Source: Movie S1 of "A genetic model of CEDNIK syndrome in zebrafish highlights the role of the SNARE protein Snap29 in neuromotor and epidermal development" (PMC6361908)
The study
The authors work with zebrafish carrying mutations in snap29, a gene for a membrane fusion protein. Loss of the human gene causes CEDNIK, a rare congenital syndrome affecting the nervous system and skin. They examine tissues, nerves, muscles and behaviour in larvae.

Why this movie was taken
It belongs to a touch-evoked response assay used to assess neuromuscular activity. This file is the wild type (AB strain) reference, identified from the caption and file order; nothing in the frames labels the genotype. One larva, 6 days post fertilization, is in a dish seen through a stereomicroscope with a digital camera. The image is greyscale, a single panel, with no fluorescent marker. The dark rod is the hand-held plastic tip used to touch the tail. The methods state 1 minute of recording per larva; no clock or scale bar is visible, the frame interval is not given, and many frames in the file are repeats.

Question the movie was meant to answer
What does the larva do, if anything, when the tip touches it, how soon, and after how many touches?

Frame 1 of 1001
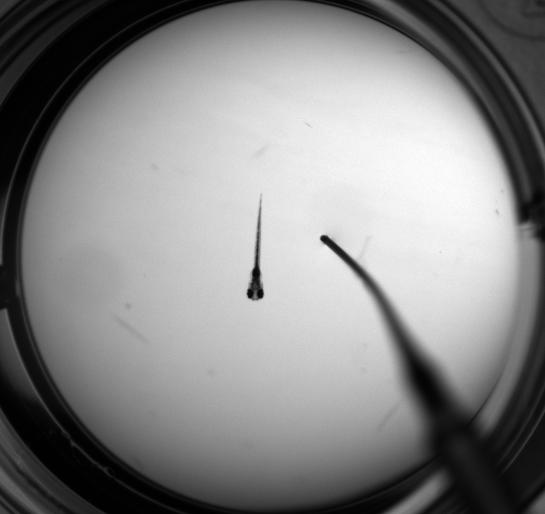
The larva is at rest before any touch, holding a touch-escape circuit ready: skin sensory endings, spinal cord and hindbrain, motor neurons, and the segmented muscle along each flank. From other work, a touch on the tail excites somatosensory neurons (Rohon-Beard cells and, by this age, dorsal root ganglion neurons), which drive spinal interneurons and hindbrain reticulospinal cells, including the Mauthner neurons. These excite motor neurons on one side while crossed inhibition silences the other. Acetylcholine released at the neuromuscular junctions then bends the body sharply, within tens of milliseconds, and alternating tail beats carry the fish off.

Every chemical synapse in this chain relies on SNARE-driven vesicle fusion. Snap29 is a SNARE protein proposed to modulate transmitter release and also active in other membrane traffic, so its loss could shift responsiveness in either direction. This wild-type fish sets the reference for whether, how fast and after how many touches a larva escapes.

Here the trunk and tail are straight, with no one-sided contraction, and both pigmented eyes show symmetrically from above, so the larva is upright, which suggests working balance. The tip is still over half a body length from its flank. One frame cannot show how long it has been still.

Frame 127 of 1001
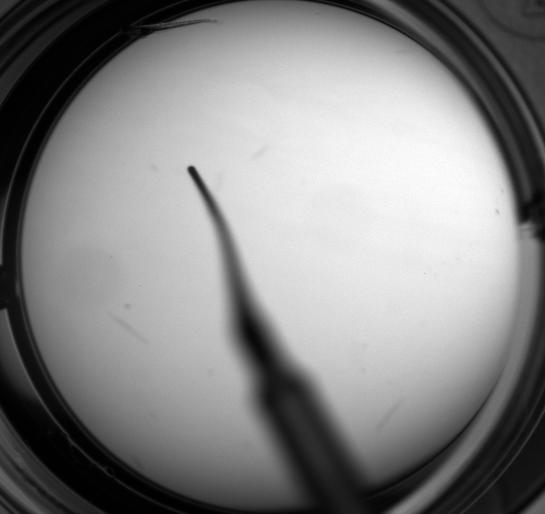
The larva has switched from rest to repeated swimming, with at least seven bouts or sharp turns, so its sensory-to-muscle pathway works and can be used again within a short time. It held still as the tip slowly closed in. Once the tip reached the left side of its tail, the next view shows its body thrown into a strong, blurred S-bend, its heading turning right by about 100°, away from the tip. That fits contraction of the flank opposite the touch, probably through reticulospinal neurons, with tail beats following down the body. If the file spans the stated one-minute recording, these views are about 0.12 s apart, which is an upper limit on that delay.

Later turns vary. With the wall on its left and the tip by the right of its tail, it bent sharply right, off the wall and toward the tool's side. Another bout began with the tip far away, so not every swim needs a touch. With the shaft beside its head, it reversed by about 170°. The tip beside its tail then preceded swims of about one and two-thirds and two and a half body lengths, the second turning left, away from the tip.

The trunk straightens between bouts. The doubled tail outline now is unchanged over several views, so it is a wall reflection. Actual skin contact is hard to prove from above.

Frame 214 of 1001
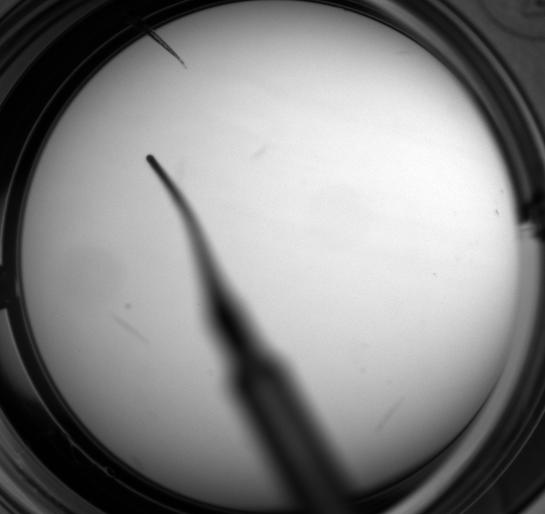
The larva repeats its swim-and-rest cycle, but it tolerates clear tail contact for a while before escaping. It first turns to face open water with the tip away from its body. With the tool beside its head and trunk, it bends strongly and swims about one and a half body lengths, then turns left again without visible contact. When the shaft crosses its head and trunk, it turns left by about 90° and moves most of a length further.

It then rests mid-dish, rotating slowly as the tip moves beside its tail, which is more likely water movement than muscle. The tip next meets the right side of the tail and pushes it aside, with no escape. Later it stays against the tail for about eight views, roughly a second if the file spans one minute. The trunk bends slightly at the contact and the fish turns slowly with it.

Only then does the larva escape: the next view shows a tail beat, about one and a half body lengths of travel, and a heading about 90° further left. That fits tail sensory neurons driving the opposite, left flank. Steady light pressure may be below threshold, or the touch endings may adapt until the tip moves. One touch was therefore not enough here.

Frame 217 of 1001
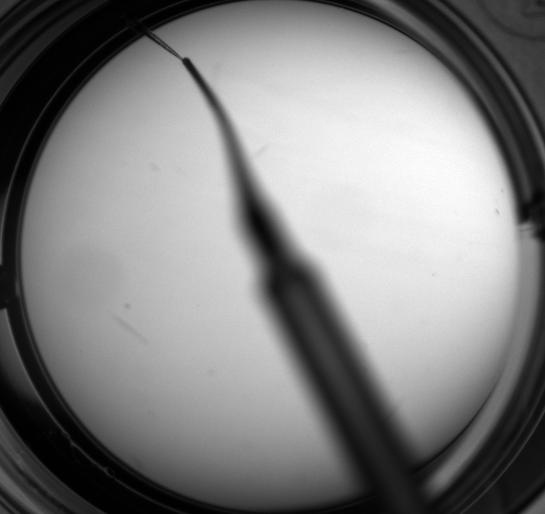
The larva is being touched again, this time at the very end of its tail, and it has not yet escaped. While the tip closed in, the fish stayed at rest with its head against the rim, so approach alone again failed to release swimming.

When the tip arrives, the tail end shifts by roughly a tenth of a body length, toward the fish's right and in the direction the tip was travelling. The trunk stays nearly straight and the head hardly moves, so the tail was probably pushed, by contact or by water. A weak first contraction of the right flank would move the tail the same way, but should also curve the body.

Sensory endings in the tail skin are probably being deformed now, yet no strong motor output shows. The contact is only just visible, so this is the start of a stimulus and cannot be read as a delayed or failed response.

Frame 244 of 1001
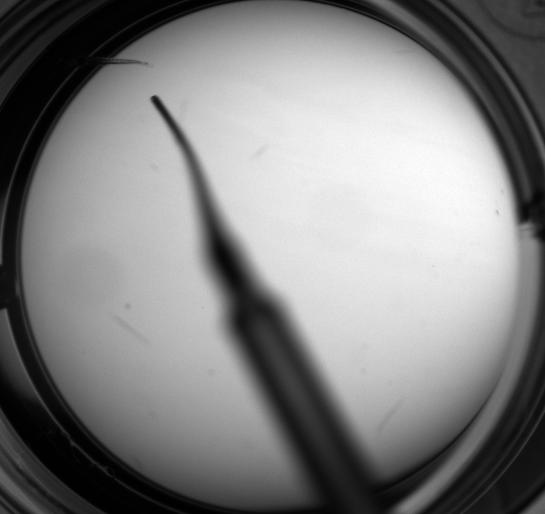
The larva now responds far more weakly than before: it turns along the wall, stays there through several apparent contacts, then moves only about half to three-quarters of a body length. First the tip carries on past the tail, the tail curves, and the body swings roughly 50° to the left. A tip pushing the tail to the fish's right would rotate it this way, though left-flank contraction may contribute.

The tip then lies beside or over the trunk and tail several times while the trunk stays nearly straight, so tail stimulation did not release a large escape each time. The larva later slips forward into the rim's shadow, and at the end rests straight with its tail just clear of the tip. This fits a short, low-amplitude tail-beat bout, but a push is possible.

The wall may block forward thrust. Habituation of the escape circuit, known from other work, could also raise its threshold, and overlap from above does not prove contact. One touch therefore cannot be assumed sufficient every time.

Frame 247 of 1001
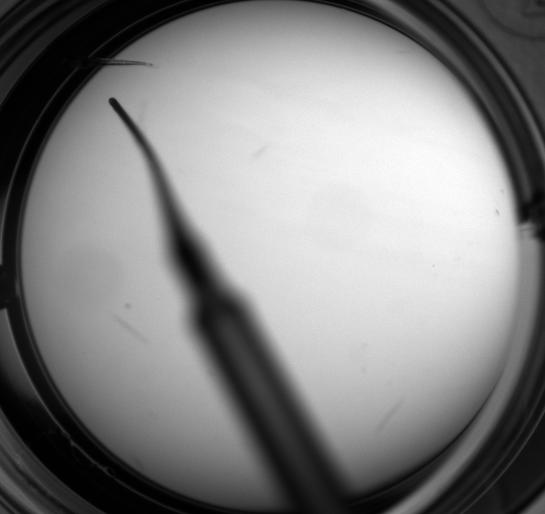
The larva stays at rest while the tip moves from behind its tail to alongside its trunk, on its left, without touching it. The visible trunk and tail remain straight, with no one-sided bend or tail beat, so its motor neurons are not driving a strong contraction. By this age, hair cells of the lateral line can detect local water flow (known from other work), and the tip's sweep probably stirs some. Any such input, or sight of the tip, has not released an escape here, in line with the earlier approaches.

The tail end slips backward by only about a twentieth of a body length, away from the rim. Tail-driven swimming would push the fish forward, so this is probably passive drift or water movement. Small pectoral fin strokes cannot be excluded, because the head lies in the rim's shadow. With no new contact, this interval tests neither habituation nor touch latency.

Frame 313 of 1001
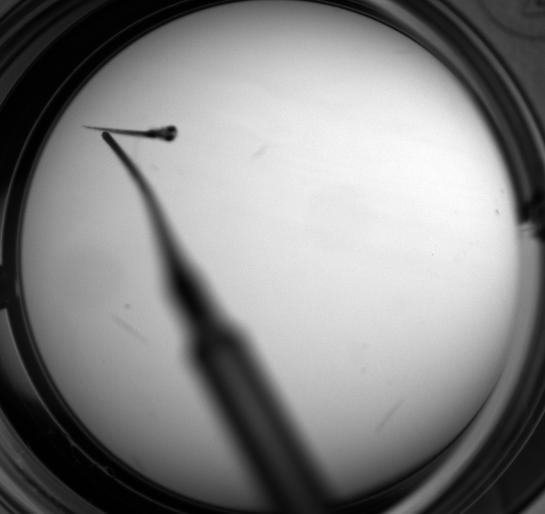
The larva is responding strongly again, which argues against lasting habituation or muscle fatigue and makes the rim a likelier reason for its earlier short move. The tip comes to lie over its front trunk at the rim for a few views; in the next view the fish is already swimming off with its trunk bent, and it comes to rest over one body length along the wall, turned roughly 60° left into open water. Contact so far forward could excite trigeminal as well as trunk sensory neurons; in other work, head stimuli recruit the Mauthner cell and its hindbrain homologs, whereas tail stimuli recruit mainly the Mauthner cell.

It drifts slightly until the tip meets the left side of its tail. The tip then stays against the tail for about four views, bending it locally and swinging the body, before the larva leaves the lit area between one view and the next. Brief or steady contact alone was therefore not enough at once.

While the tool probes the rim's shadow, the larva reappears there facing back the way it came. It then turns off the wall into open water, its tail still bent from a beat, although the tip is about three-quarters of a length away. This bout could be spontaneous or a reaction to the moving tool. The tip is now at the right side of its tail and the fish is straight, with no new response yet.

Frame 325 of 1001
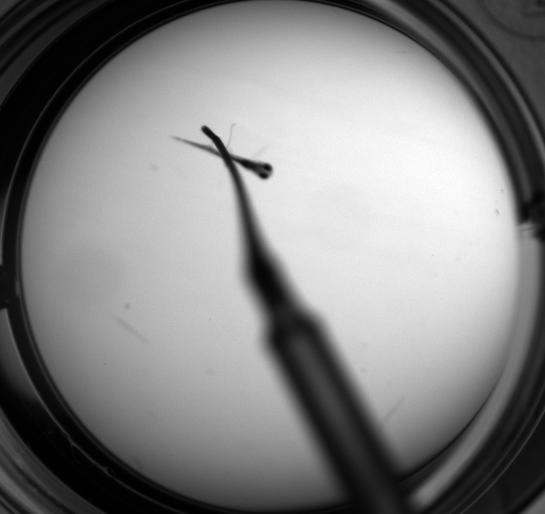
The larva makes one short forward swim and rests again, with a tail bend caught mid-bout. It first stays nearly still while the tip leaves its tail and the tool crosses its snout. About two views after the tool reaches the snout, the fish lies about 0.8 body length ahead, its trunk gently curved and its tail end bent toward its right. That shape fits right-flank muscle contracting late in a tail-beat cycle, though the shaft beside the tail could add to the bend. The tip was drawn back toward the tail meanwhile, so a push cannot explain the forward travel.

The larva glides or beats about a fifth of a length further and straightens, having turned only about 20° right. The tool at its snout probably triggered the swim, through trigeminal endings or sight, but this resembles a low-angle forward bout more than a large Mauthner-type turn away from a head touch. An earlier bend could be missed, and a spontaneous bout remains possible.

The tool now crosses the mid-trunk without response, and may simply lie above the fish.

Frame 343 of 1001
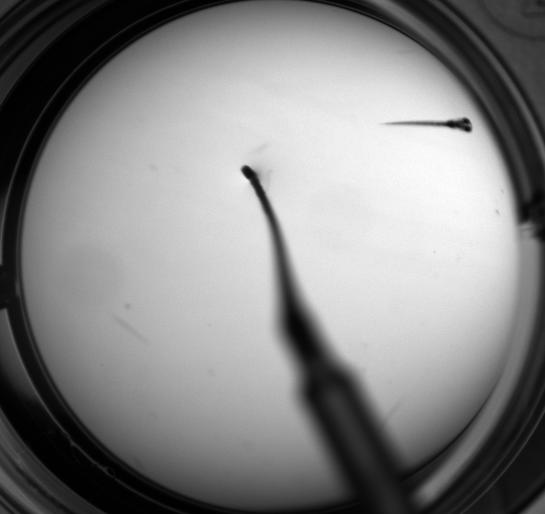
The larva makes another strong, nearly straight forward escape after trunk and tail stimulation, so its sensory-to-muscle pathway is still not exhausted. For about seven views the tool lies across its rear trunk and tail while the head stays in place. The body curves briefly where the tool crosses it, then straightens. This local bend fits passive deformation, so the tool was probably touching the fish and not merely lying above it, as I suggested earlier. Pressing on the skin this long did not at once recruit the swimming circuit.

The tool then shifts toward the tail end, and the next view catches the larva in mid-bout about one and a half body lengths ahead, its tail thrown into a strong, blurred curve by flank muscle. One view later it has glided about a quarter length more and is straight, turned only about 20° left. The whole bout is therefore very short. The low angle fits spinal swimming circuits and reticulospinal drive producing alternating tail beats more than a large Mauthner-type turn, although the very first bend falls between views. In younger larvae, stimulating more posterior skin neurons gives smaller turns [PMC4904276].

The larva then rests near the rim without further movement, consistent with one self-ending bout.

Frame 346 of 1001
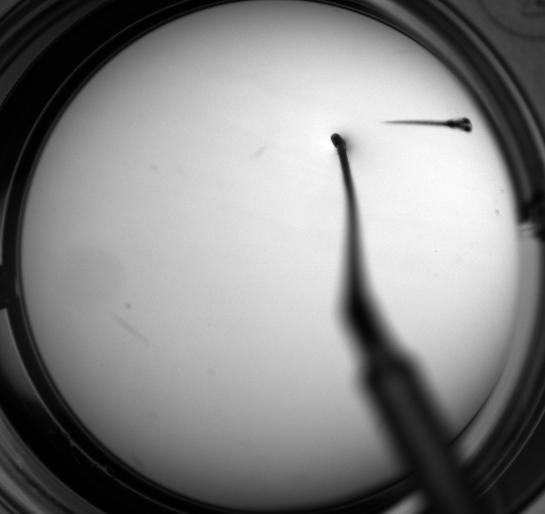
The larva stays at rest after its last bout, and its escape circuit is not triggered by the tip closing in from behind. The tip goes from roughly one and a half body lengths behind the tail to about half a length, slightly to the fish's right. Meanwhile the head keeps its place and heading beside the rim, and the trunk stays straight, with no one-sided contraction or tail beat. The tail end shifts by only about a fiftieth of a body length, which is more likely water movement or measurement error than muscle activity.

The tip's sweep probably sends some flow toward the lateral line hair cells, but any such input, or sight of the tip, remains below the threshold for swimming, as in earlier approaches. The tail has not been touched, so this is a pre-stimulus baseline and not a failed response. The number of movie frames cannot be converted into a resting time.

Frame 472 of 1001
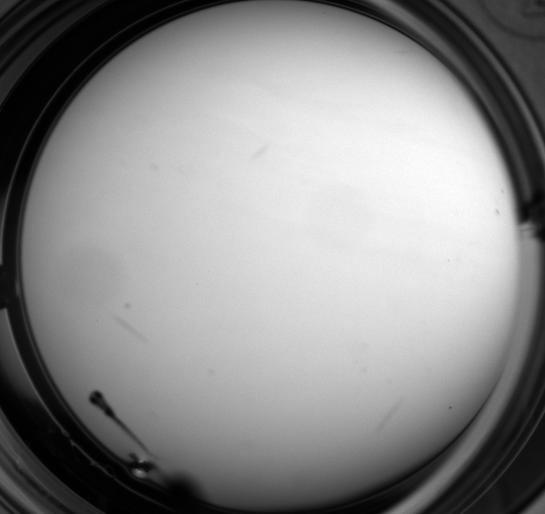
The larva keeps swimming under pursuit, now travelling around the dish with the wall on its left, and its escape and swimming circuits still show no lasting fatigue. First the shaft lies across its tail and then its trunk for about four views, kinking the body where it crosses, so contact is likely. In the next view the larva is already at the rim with its tail bent, having turned right, and it disappears into the rim's shadow as the tip follows.

It reappears beside the shaft, heading along the wall about 90° to the right of its earlier course, and works its way on in several bouts; one tail beat is caught in mid-bend. After a rest of many views beside the tool, its largest move here, about one and a half body lengths, is completed between two views and takes it past the tool. A push is an unlikely explanation, so alternating tail beats probably drove it, with the wall limiting its direction. This refines my earlier explanation: the rim may hinder a fish facing it, but does not prevent a long swim along it.

Shorter moves follow, including a bent-tail bout of about half a length with the tip at its tail. Between bouts it rests for long stretches with the tool close by. It now lies straight, tool again beside the tail's left side. Some of this wall-following could also be spontaneous.

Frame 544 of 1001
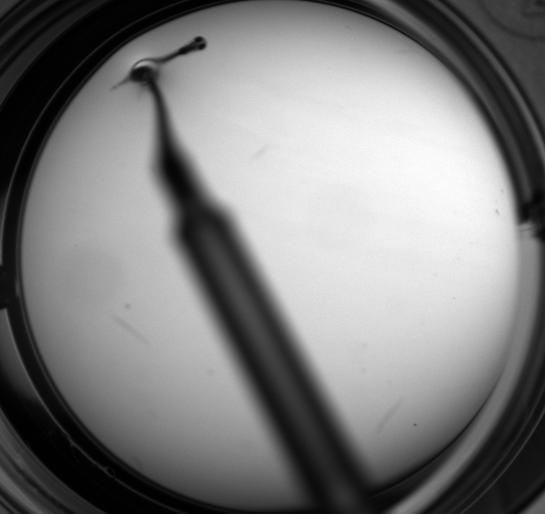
The larva swims on along the rim in a series of short bouts, so its motor circuits and muscles still produce thrust after many stimuli. With the tip at its tail, the next view catches it in a strong bend, its head swung left and its tail curved toward the tool; it then travels about one and a half body lengths along the wall and rests while the tip approaches again.

Once the tip has lain beside the tail for several views, the larva advances about 0.7 body length and turns about 30° right, off the wall. The tip pushing the tail could add to that rotation, but not readily to the forward travel, so tail beats probably drove it. With the tip at the tail end it moves a little under one length, then makes a strong tail bend that gains only about a fifth of a length, then just over one.

Its heading swings roughly 100° right overall, with the wall kept on its left, so the rim's curve probably guides these moderate turns. Each bout is finished within about two views of its start, which fits short steered swims. The leftward swing in the first bend shows that the final path along the wall need not report the direction of the first contraction.

The tip now overlies the tail, which is only slightly angled beneath it; no response to this apparent contact shows yet.

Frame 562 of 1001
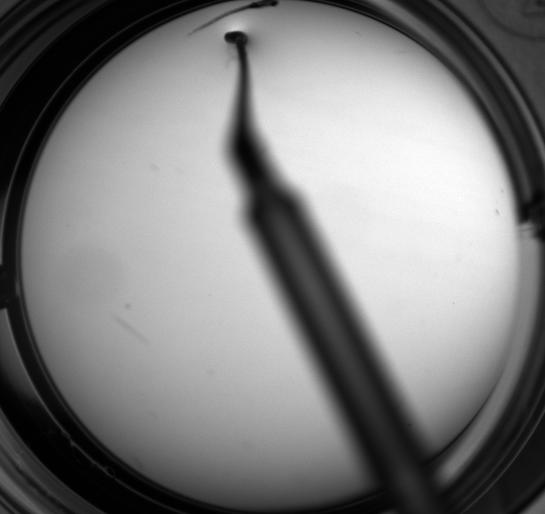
The larva holds still while the tool lies over its body, then makes one moderate forward bout to the rim. Its head and tail keep their place as the tool passes from the tail to just behind the head and back to mid-trunk. The tail touch I suggested last time may therefore have been overlap only, with the tip above the fish, or contact too weak to recruit the escape circuit.

The larva next lies about four-fifths of a body length ahead, turned only about 10° right. The tip withdrew sideways across the trunk to the fish's right, so it could hardly have pushed it forward; tail beats probably drove the move. That withdrawal may have brushed trunk sensory endings or stirred water, but a spontaneous bout is possible.

The fish barely advances afterward. Its tail curves gently toward its right, perhaps from weak right-flank contraction, water movement or resting against the curved wall. The tip is now beside its trunk without visible contact, and latency remains unreadable.

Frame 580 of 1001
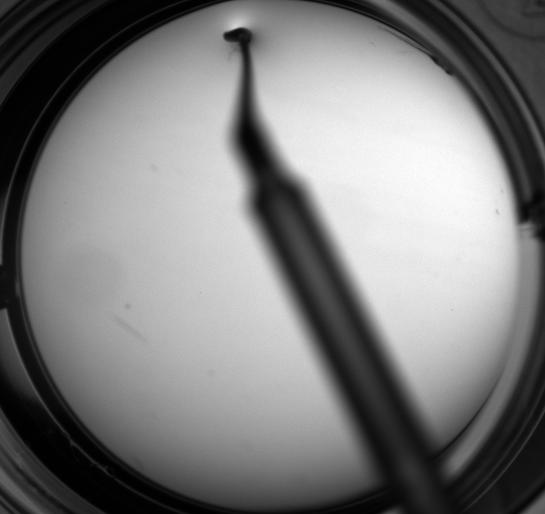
The larva answers apparent contact with its rear trunk and tail by swimming away along the rim, but not at once. The tip first closes in from the fish's right, then lies across its body, shifting from mid-trunk to the base of the tail. Through these several views the head, tail and posture stay fixed. The contact may have been too light to drive the escape circuit, or the tip may have passed above the skin until late. The unchanged gentle body curve makes resting against the curved wall a better explanation than the weak right-flank contraction I suggested earlier.

The next view catches the larva blurred in mid-swim about one body length ahead; one view later it lies about 0.8 length further and has stopped, while the tip withdraws. This is therefore most likely one short bout. A push cannot explain that travel, so alternating tail beats probably did. Its heading turns right by about 50°, following the rim, whereas a touch-evoked first bend away from the tool would point left, into the wall. Wall guidance may therefore mask any such bend. How long the skin had really been touched before the swim cannot be read.

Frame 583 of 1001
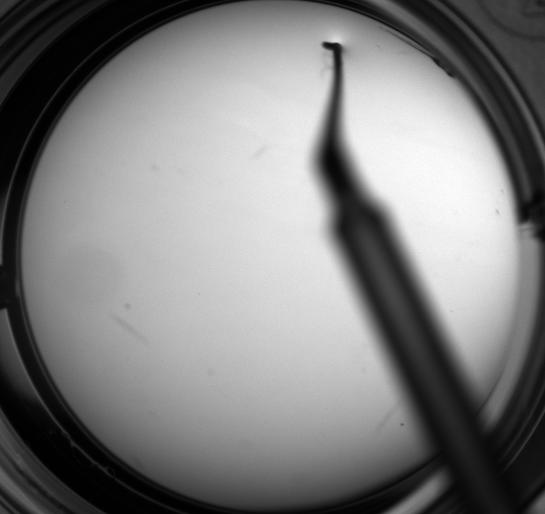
The larva rests against the rim after its last swim, and its escape circuit stays silent while the tip closes in from behind. The tip comes from nearly two body lengths behind the tail to about half a length, slightly on the fish's right. The larva keeps its place, its heading and its shallow curve along the wall, with no sharp one-sided bend or tail beat, so its motor neurons are not driving a strong contraction of either flank. Any forward shift is only a few hundredths of a body length, small enough to be drift or water moved by the tool.

The larva's previous bout has therefore ended without continuous swimming. Sight of the tip, or flow sensed by lateral line hair cells, probably again remains below the swimming threshold. No contact with the tail is visible yet, so this is another baseline before stimulation and says nothing about latency or habituation.

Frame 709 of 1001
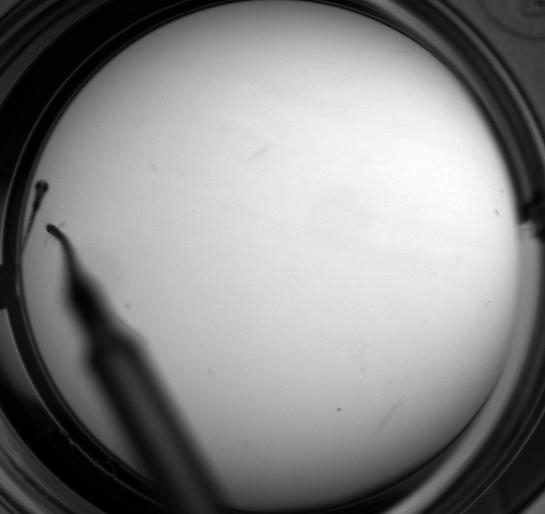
The larva now makes its longest sustained retreat so far, circling more than half the dish with the wall always on its left. Its motor neurons, neuromuscular junctions and trunk muscle therefore still deliver repeated thrust late in the trial. It advances roughly nine to ten body lengths in all, in many separate bouts of about half to one and a quarter lengths with rests between them, apart from brief stretches hidden in the rim's shadow. It turns right by roughly 250°, following the rim, so guidance by the wall explains this better than a series of large Mauthner-type turns. Wall-following is also common in undisturbed larvae.

Pursuit probably drives much of the swimming. The tip first lies over its tail and trunk at the rim for several views before it leaves. Later, with the tip close behind, an S-shaped body bend is caught in the middle of a short bout, direct evidence of alternating flank contraction. The last clear sequence comes when the tip rests beside the tail end; the larva then bends its front body off the wall and ends about one and a quarter lengths ahead, too far for a push alone. In other bouts the tip trailed without visible contact, so water flow, vision or unseen touches may have contributed.

The trunk is nearly straight now, with the tip beside its right side but not touching.

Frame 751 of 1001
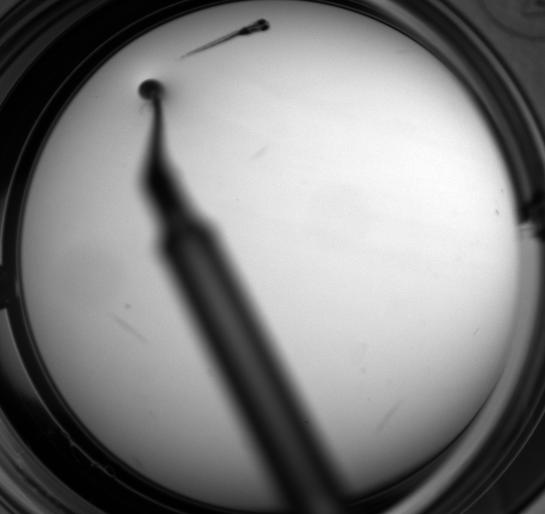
The larva gives two similar forward escapes after apparent contact with its trunk and tail, so late in the trial these stimuli still recruit its swimming circuits. First the tip crosses the base of the tail from the right, then stays alongside the trunk for several views while the fish remains straight and still. With the tip hardly moving, the next view shows the larva in mid-bout, its tail strongly curved, and it comes to rest about 1.1 body lengths ahead. The long contact therefore did not release a swim at once, and the effective stimulus may have been a small movement of the tip or the larva's own timing.

The larva makes a second, smaller bout of about 0.3 length, again with a clear tail bend, although the tip is well behind it. It then rests while the tip approaches, probably only at the water surface, since a dark meniscus surrounds it. When the tip comes to overlie the rear trunk, the very next view shows a strong body bend, and the larva moves about 1.2 lengths, far more than the tool did, so tail beats must have driven it. This response began within one interval between views, about 0.12 s if the file spans one minute.

Its heading turns right by about 50° overall, toward the tool's side but along the rim. This again favours wall-guided swimming over large Mauthner-type turns away from touch.

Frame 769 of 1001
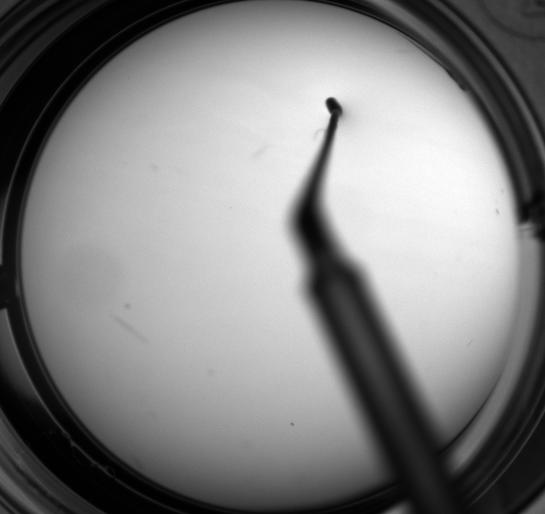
The larva escapes again, and this touch-to-swim sequence is among the clearest so far. First the tip comes up against the trunk from the fish's right and the tail seems to curve around it, while the head stays in place. The meniscus around the tip could distort that outline, or the tail may have been deflected slightly, so I do not read it as a first muscle bend.

The tip then lies across the mid-trunk for a couple of views without its broad meniscus, so it has probably dipped below the surface and could press on the skin's sensory endings. In the next view the larva is blurred in mid-swim about one and a half body lengths ahead, while the tip has hardly moved, so tail beats produced the travel. It advances about half a length further and then rests in the rim's shadow as the tip is withdrawn and brought round again.

Its heading turns right by about 60°, along the wall, so any turn away from the touched side may be masked. The swim started between two views, but the moment of real skin contact is not visible, so latency cannot be measured exactly.

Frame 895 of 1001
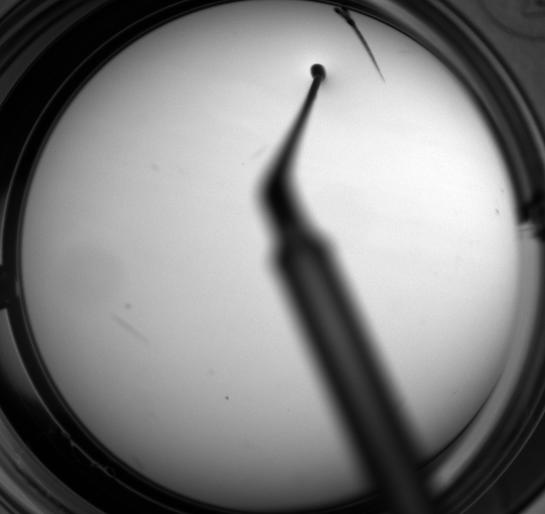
The larva breaks off its wall-guided circuit and makes about eight bouts with large turns, showing that late in the trial its circuits can still steer sharply as well as drive forward swimming. It first turns about 95° right, out of the rim's shadow, with the tool well away, so this turn may be spontaneous or visually driven. After the tool crosses its trunk it swims about 1.1 body lengths, and after the tool lies over its head and trunk it turns left by about 90° and swims about 1.7, each time with a curved tail. At the opposite rim, the tool crossing its tail is followed by a strong U-shaped bend.

With the wall on its right and the tip reaching the left of its tail end, it turns left by about 65° into open water, toward the tool's side. There the tip presses the left of its tail for about six views, deforming it without an escape; then the fish swims almost one and a half lengths and turns about 75° right. The tip next deforms the right side of the tail for several views before the larva turns left and swims nearly a length to the rim. In open water both turns are away from the touch, as expected if the opposite flank contracts first; beside the wall the free direction seems to win.

Sustained pressure again does not act at once. The larva now rests straight, facing the rim.

